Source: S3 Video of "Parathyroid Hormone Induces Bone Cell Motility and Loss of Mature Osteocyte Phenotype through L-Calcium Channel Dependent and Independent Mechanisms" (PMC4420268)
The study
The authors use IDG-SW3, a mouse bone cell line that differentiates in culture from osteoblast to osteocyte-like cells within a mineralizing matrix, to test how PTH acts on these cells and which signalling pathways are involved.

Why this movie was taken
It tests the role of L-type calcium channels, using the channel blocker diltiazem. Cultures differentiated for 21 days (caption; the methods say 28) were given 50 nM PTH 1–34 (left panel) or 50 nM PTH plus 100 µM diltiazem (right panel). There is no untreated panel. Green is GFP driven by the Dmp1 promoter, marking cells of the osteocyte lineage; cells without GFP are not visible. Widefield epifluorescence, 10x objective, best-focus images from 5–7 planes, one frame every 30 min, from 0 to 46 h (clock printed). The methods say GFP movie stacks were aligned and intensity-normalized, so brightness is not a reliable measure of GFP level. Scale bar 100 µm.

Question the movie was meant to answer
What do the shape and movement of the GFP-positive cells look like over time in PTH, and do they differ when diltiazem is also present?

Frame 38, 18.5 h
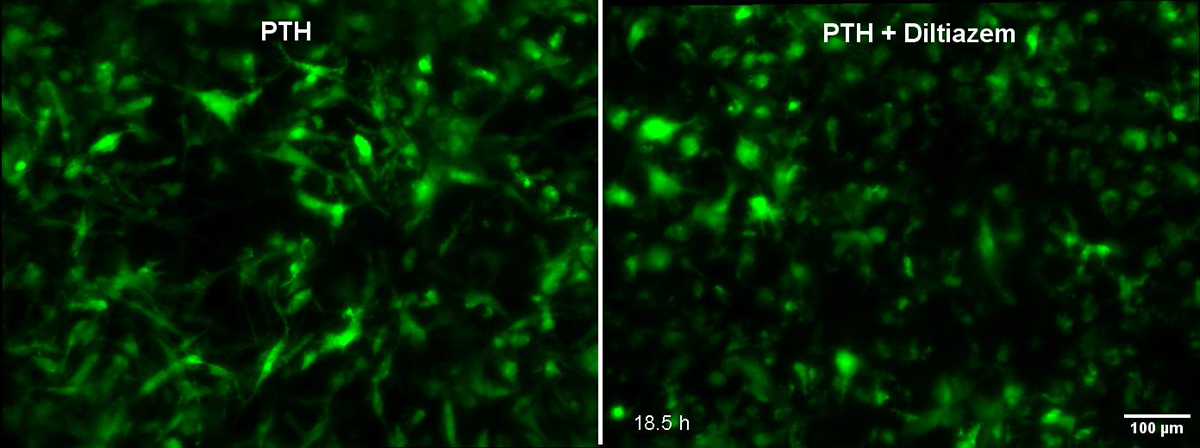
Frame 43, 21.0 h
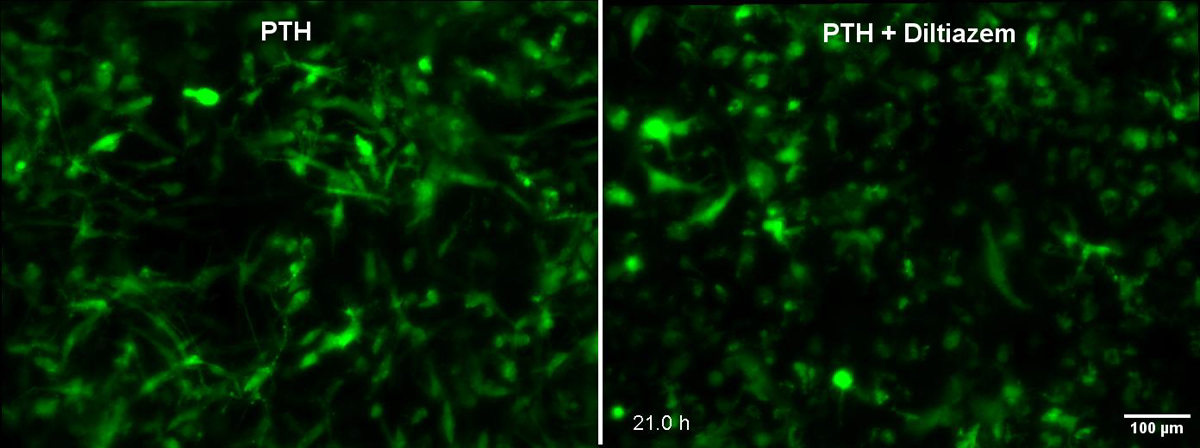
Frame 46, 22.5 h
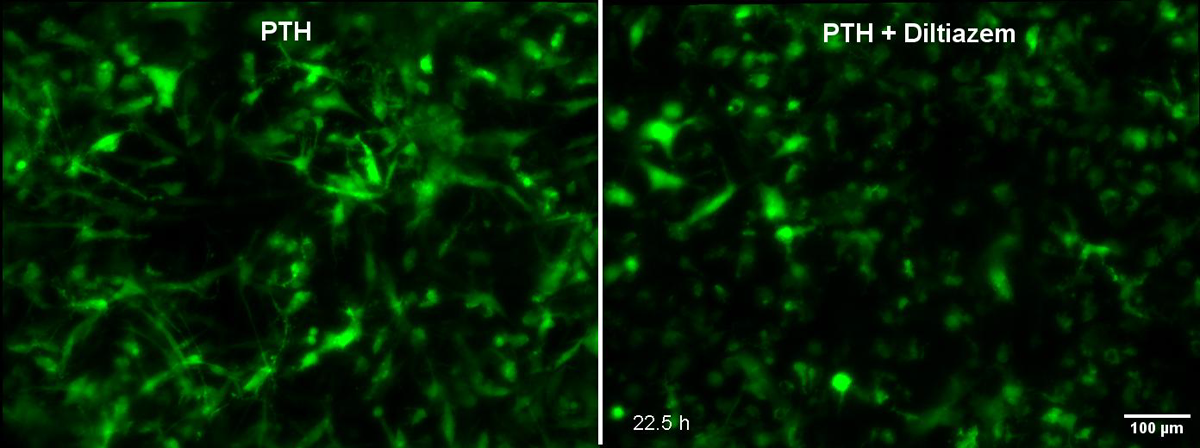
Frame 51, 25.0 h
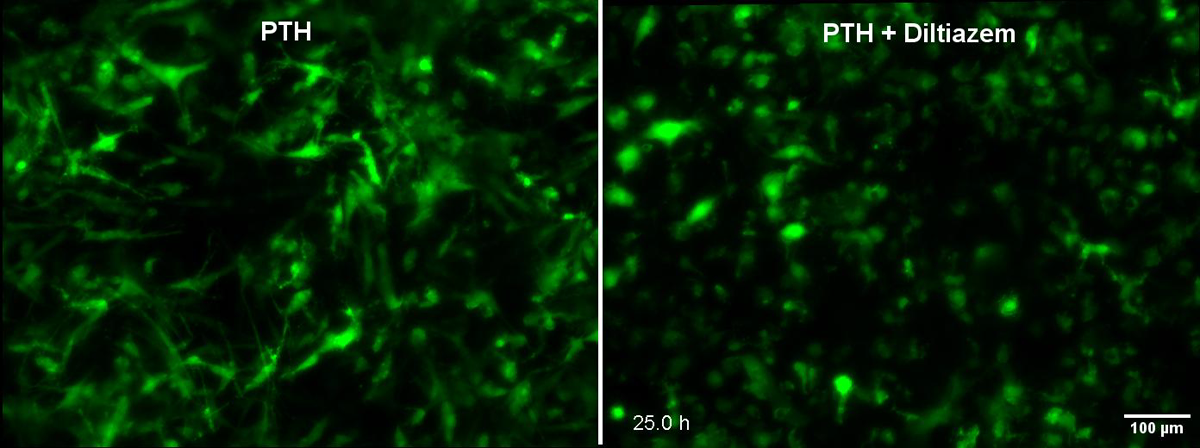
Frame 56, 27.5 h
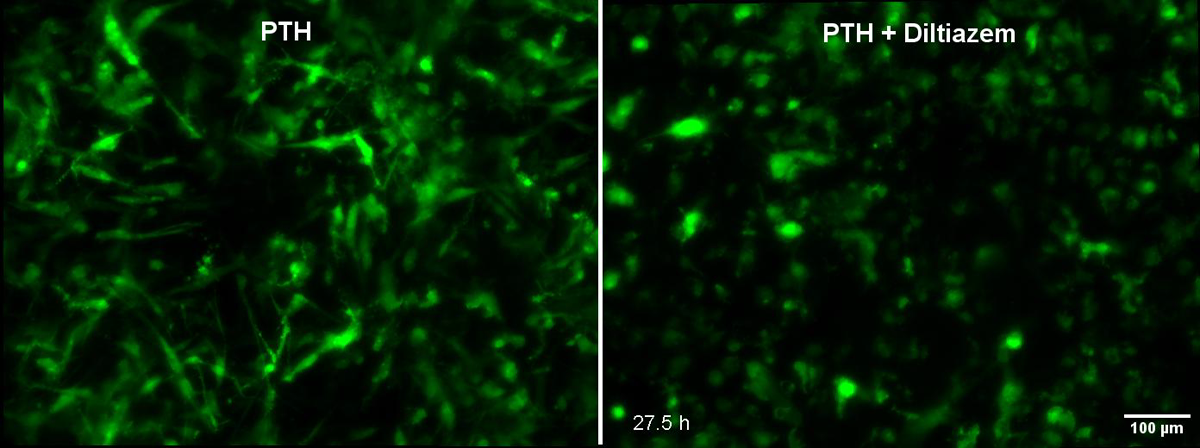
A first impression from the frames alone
Collapse, recoil, re-spreading and a second migration in one cell. Seen: a broad, armed cell becomes a ball by 20.5 h, is broad again by 22 h near its 16 h position, and migrates again from 26 h with a long tail. No daughter cells appear. Established: loss of front adhesion under actomyosin tension makes a cell snap toward remaining anchors. Inference: retained tail anchors may act as a mechanical memory of earlier position, so PTH-driven motion may be partly shuttling on fixed attachments rather than free travel.

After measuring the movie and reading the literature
A migrating bone cell balls up and backtracks
In PTH, one crawling bone cell suddenly pulled itself into a ball, ran back about 0.1 mm along the line of its own tail, re-spread near its old position and crawled off again; one cell in a second PTH movie also collapsed, once to a new place and once near an old one, so the movies show a real retraction and reversal but do not show that cells remember where they were.

The tests that would settle the mechanism, namely actin and adhesion imaging, tail cutting and faster frames, cannot be run here, and three followed collapses in two cells are too few to compare with random directions. What can be checked is the event, and it is real.

A bright GFP-positive cell in PTH rests in the upper left until about 16 h, then crawls 107 µm to the lower right, drawing out a thin tail and touching a neighbour. Between 20.0 and 20.5 h its arms vanish and it becomes a ball, leaving a bright fragment on the tail line. Half an hour later the body has reached that fragment; by 22 h it is broad again, 2-6 µm from its earlier resting place. It then migrates 90 µm beyond. Registration shows no drift; no daughter is seen.

The return runs at 157°, the tail at 162°. The first 47 µm could be recoil to the fragment. The next 54 µm is slower, and the far tail is no longer visible, so active repolarization probably took part (inference).

The S1 PTH movie contains one more cell, collapsing twice. The first time its front is lost and it moves 108 µm to its rear, 94 µm from anywhere its body had been since frame 6. The second time it moves about 70 µm and lands near its early home, but about 60° off the line it had just travelled. Thus 2 of 3 collapses ended near a former position and 1 did not: memory of place is neither shown nor excluded. A possible S2 case was not verified. Untreated S1 cells showed none, but they hardly move.

In diltiazem, one cell retraced its path without balling, and two rounded without a return. So collapse need not lead to return, and return need not involve collapse. Nothing here measures dependence on PTH or on calcium channels.

Contact with the neighbour may be the trigger, as for osteoblasts touching osteoclasts. Mitosis is unlikely because the dumbbell's small lobe pre-existed as the tail fragment, although nuclei are invisible and intensity is unusable.

The passages read, Fig 3 and Fig 6 of the source paper give elongation and mean velocity, not this event. The nearest opened paper describes recoil after rear adhesion failure; footprint-guided return is known in MDCK cells. The new part is small: rearward collapse in two osteocyte-lineage cells in PTH. The useful caution is that mean velocity counts backtracking as motility.

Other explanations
1. Contact inhibition of locomotion as trigger (about 35%, compatible with the main account). For: contact in frames 38-41, then collapse and reversal. Against: 30-min sampling, dense field, GFP-negative cells invisible; the osteoblast case opened involves osteoclasts and minutes. Not tested in S1.
2. Mechanical memory of a former position through tail anchors (about 15%). For: 2 of 3 collapses landed within about 6 µm of a former body position. Against: 1 of 3 landed 94 µm away; in the main cell the tail near the return site is not visible in frame 42, though a thin tether could be below detection; both cells then moved on. A cell going back along the line it came by must cross old ground, so the main return is weak evidence.
3. Attraction to a deposited footprint (about 15%). For: known in MDCK; would explain travel beyond the fragment. Against: later movement onto new ground; S1 first landing.
4. Mitotic rounding, completed or failed (about 7%). For: 30-60 min ball, dumbbell in frame 43; intensity not conserved. Against: the small lobe sits on a fragment already present in frame 42 and one cell follows; Dmp1-Cre cells arose by division in 0 of 103 cases in a related culture. Nuclei are not visible.
5. Drift, splice, mis-tracking or display artefact (under 3%): registration and frame-by-frame views argue against it. Death: the cell re-spreads and migrates.

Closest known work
Nearest, opened: PMC6414652. Adhesion failure with recoil rapidly translocates mesenchymal cells along their axis, leaving paxillin-rich remnants; it also cites older chick-fibroblast retraction-induced migration. Same: sudden axial translocation after apparent release. Differs: the rear fails and the cell goes forward; here the front is lost and it goes back. What is left as new is only the cell type and PTH setting and the rearward direction, in 2 cells.
PMC5482063 (opened): osteoblasts collapse protrusions and reverse on touching osteoclasts. Same: lineage and reversal. Differs: identified trigger, no ball with a 100 µm return in the passages read.
PMC8257581 (opened): cells drawn back to visited ground by footprints. Same: shuttling. Differs: MDCK on printed substrates, no collapse.
PMC6759523 (opened): Dmp1-lineage motility; no such collapse in the passages read.
PMC10165398 (abstract only): partial adhesion loss triggers actomyosin-dependent rounding. PMC7614879 (abstract only): retraction fibres as memory of interphase shape in mitosis.

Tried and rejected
Automated elongated-to-ball search in all six panels found the known event at frame 42 and 15-16 others, mostly viewed as strips: many were already-round cells, fixed spots, clusters, or clock text. Clear second case: the S1 PTH cell (two candidates). Rounding without return: diltiazem cells (684,225) and (781,227). The search used fixed brightness cut-offs and misses dim cells, so it gives no rate.
Excursion-and-return search: hits 3 (main PTH), 2 (main diltiazem), 0 (S1 control), 0 (S1 PTH), 3 and 0 (S2). It did not flag the S1 cell, and several hits look like track swaps or passing cells in the strips, so the counts are not used.
A possible S2 case (85,232) was left unverified.
Intensity as a division test: spoiled by saturation and normalization.
PTH versus diltiazem rates, and returns against randomized directions: too few events, not run.

